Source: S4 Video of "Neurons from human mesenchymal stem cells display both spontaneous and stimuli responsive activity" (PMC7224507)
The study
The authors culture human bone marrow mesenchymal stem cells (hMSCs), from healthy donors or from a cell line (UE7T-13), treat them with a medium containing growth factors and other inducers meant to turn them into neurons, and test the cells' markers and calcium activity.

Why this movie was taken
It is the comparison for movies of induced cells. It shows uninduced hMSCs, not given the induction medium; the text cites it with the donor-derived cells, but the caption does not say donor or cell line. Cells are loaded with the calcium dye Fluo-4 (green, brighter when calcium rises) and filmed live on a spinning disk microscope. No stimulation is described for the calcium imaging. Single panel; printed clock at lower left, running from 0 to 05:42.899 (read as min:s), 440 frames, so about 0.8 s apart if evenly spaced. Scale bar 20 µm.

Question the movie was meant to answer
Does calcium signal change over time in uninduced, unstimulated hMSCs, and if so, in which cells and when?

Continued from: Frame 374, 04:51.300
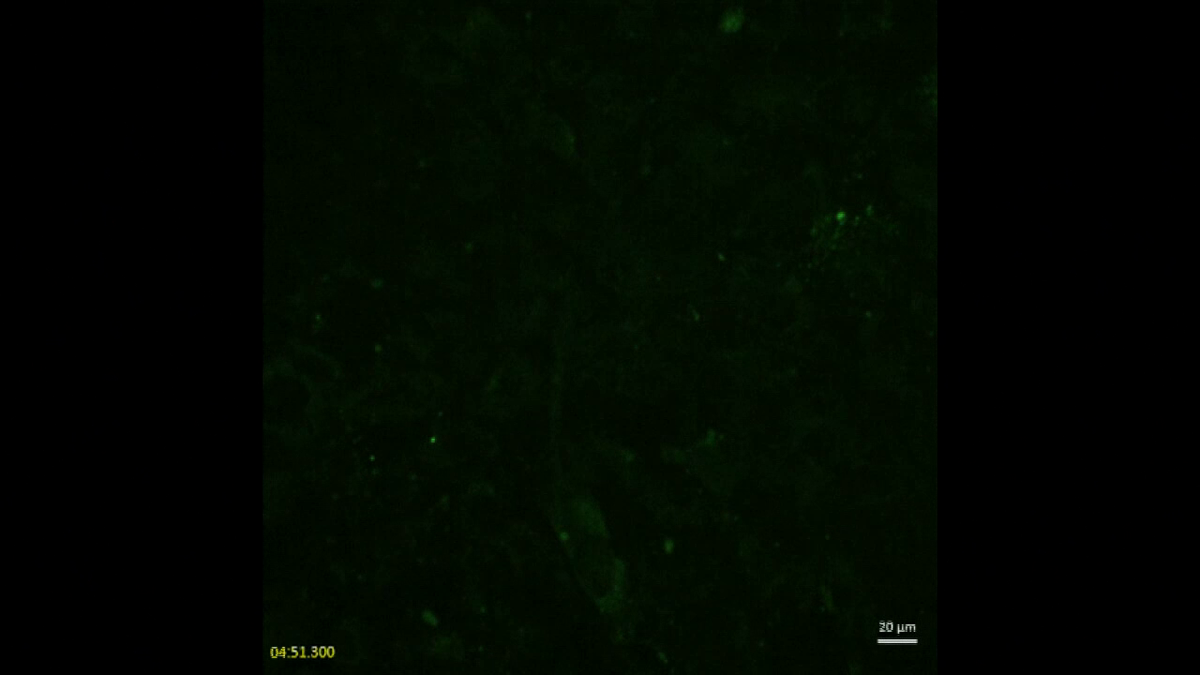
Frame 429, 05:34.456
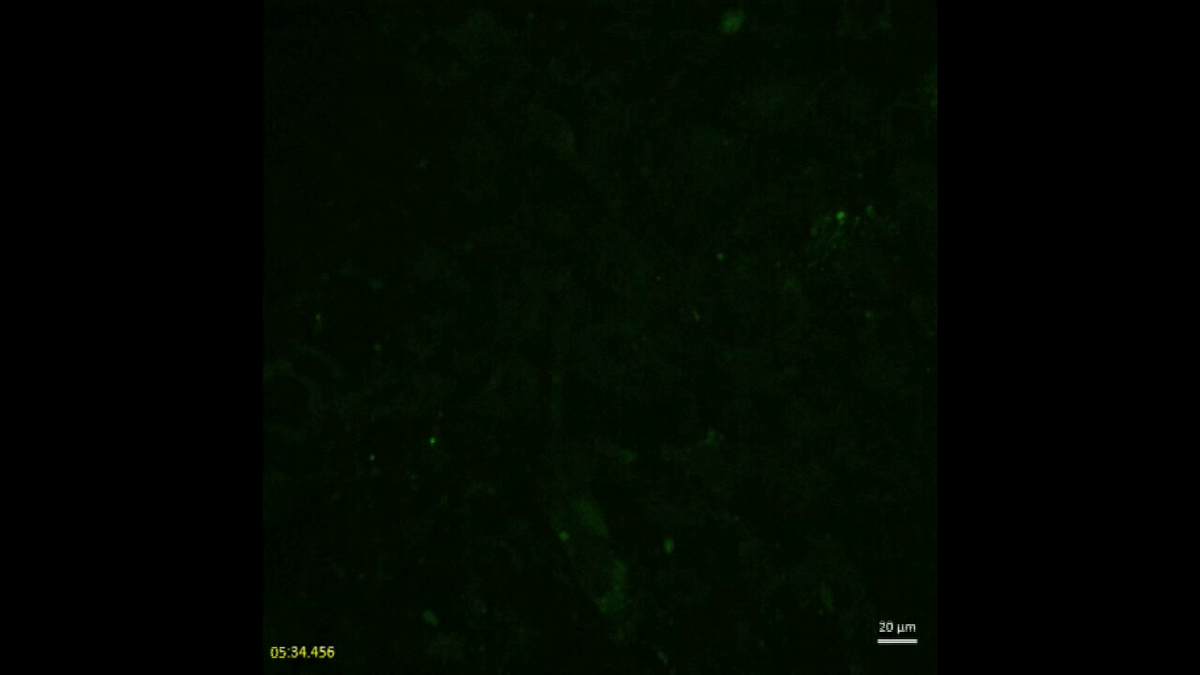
The mesenchymal stem cells stay mostly quiet to 5 min 34 s. The small angular cell slips back from its last, weaker rise within about ten seconds, and its body remains faintly traceable.

The elongated cell departs slightly from its steady fading. Between about 5 min 16 s and 5 min 31 s its crescent gains some 6% in Fluo-4 signal, while the oval and the rounded area between them do not rise. A local calcium increase in the cytosol around a possible nucleus could do this. But parts of the layer nearby also brighten faintly at about the same time, so a small focus or video change is at least as likely, and I would not count it as a transient.

Across the movie, the dominant change is a shared loss of Fluo-4 signal, fastest at first, best explained by bleaching or dye loss. On top of it, a few cells show weak, slow, asynchronous calcium rises, with no wave between neighbours.

As a baseline for induced cells this is useful but limited: few cells are well loaded, no agonist tests responsiveness, and events that are very brief or very weak could be missed.

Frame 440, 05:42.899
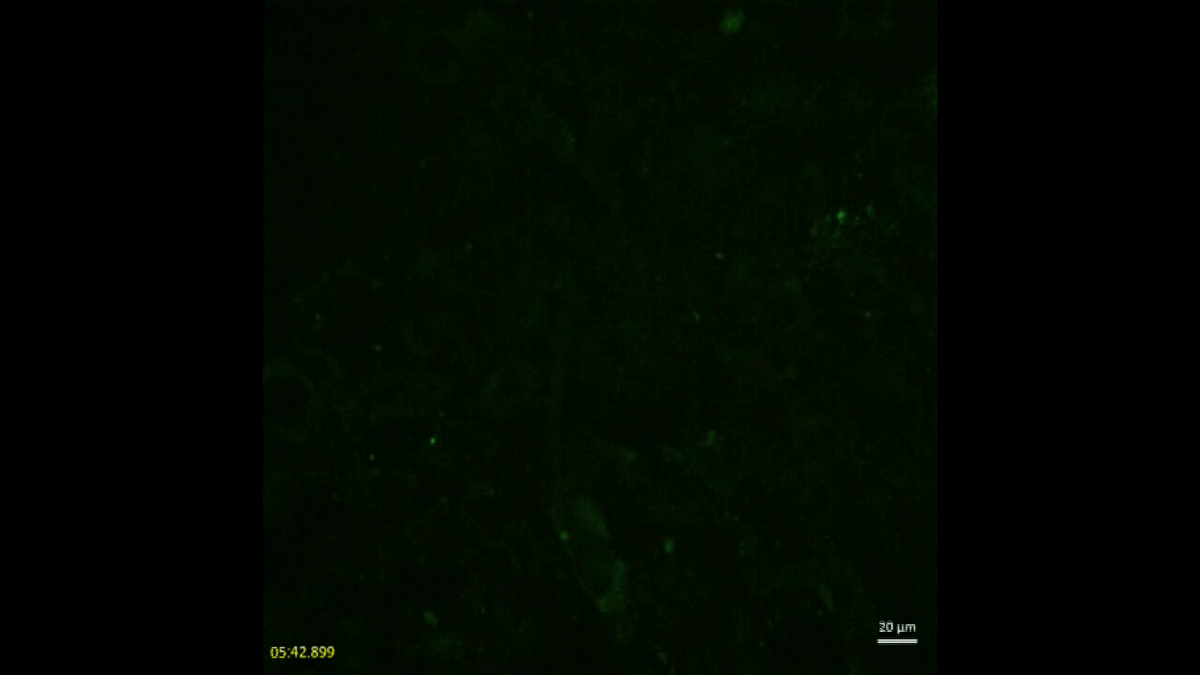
The mesenchymal stem cells end the recording without a new calcium transient. Over these last eight seconds the elongated cell's crescent loses a little of its late gain, its oval keeps its pattern, and its process is faint but traceable. No signal passes between neighbours.

For the movie's question, Fluo-4 signal changes in two ways. Nearly everywhere it fades, most likely through bleaching or dye loss. In a minority it also rises and recovers: the small angular cell repeatedly, the cell at the field edge twice, and the dim cell beside the process tip once clearly. The rises are about 5 to 20% above the local trend, take from about twenty seconds to most of a minute, and are not synchronised. In most other cells, calcium removal probably keeps pace with leak, without enough IP3 or channel opening to trigger regenerative release.

Uninduced cells are therefore not wholly silent. If induced cells show larger or more frequent transients, that would suggest a difference in calcium handling, provided that dye loading, focus and cell health were comparable, but transients alone would not make them neurons.

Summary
Resting cells hold cytosolic calcium near 100 nM by pumping it out or into the endoplasmic reticulum. Opening IP3 receptors or plasma membrane channels would raise it and brighten Fluo-4. In other work, undifferentiated MSCs often oscillate this way spontaneously: 89% of adipose MSCs in one study, at a median of 100 s [PMC4999807].

Here, cytosolic signal is faint and fades in many cells together, fastest in the first minute. Many grains fade too, so bleaching or dye loss is likelier than a shared fall in calcium. The elongated cell mostly just fades, and its process stays traceable to the end.

Against this fading, a few cells raise and then lower their calcium. The small angular cell climbs slowly to a peak near 40 s, recovers by about 70 s, and rises again near 2:39 and 3:36. A dim cell beside the process tip peaks near 30 s, and a cell at the field edge peaks near 1:24 and 2:48. These rises are only about 5 to 20% above the local trend, and no wave joins them. Their source, probably store release with some entry, is inferred, not measured.

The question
Answered yes, weakly. Fluo-4 signal changes over time in two ways: a shared fading, and small, asynchronous rises in at least three cells at the times above. The angular cell is the clearest, because it repeats and because its body brightens while its margin and surroundings do not. A possible fourth rise near 4:50, a faint cell near drifting grains at 2:26, and a 6% gain in the elongated cell's crescent near 5:30 are less certain.

The movie argues against large calcium rises or spreading waves. In the induced-cell movie of the cell line (S1), the same kind of measurement finds individual cells brightening two- to threefold, so such events would have been detected here. That comparison is not clean: the uninduced layer is denser and dimmer, out-of-focus light dilutes its changes, and no agonist shows that the quiet cells were able to respond. Very brief or weak events in dim cells could also be missed.

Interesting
1. The angular cell's peaks are about two minutes and then 57 s apart, and its first event is longer and larger than the later ones. This could be a cell near the threshold for IP3-driven release. High confidence that its signal rises, moderate that this is calcium, low on mechanism. Test: bleach-corrected traces from the raw data, an IP3 receptor or phospholipase C inhibitor, then ATP and ionomycin to check responsiveness and loading.

2. The process-tip cell and the angular cell, and less certainly a few others, look raised early and decline between about 35 and 75 s. Handling or the start of illumination may have stimulated them, or they may simply have been active by chance. Low confidence. Test: a longer rest in the dark before recording, and repeated short recordings at lower light.

3. The elongated cell has a brighter oval near its process and a darker rounded area inside the crescent at its other end. The rounded area is the likelier nucleus, since several other cells also have dim centres, but it could be a vacuole, or two cells could overlap. Low to moderate confidence. Test: add Hoechst and a membrane dye and take a z-stack.

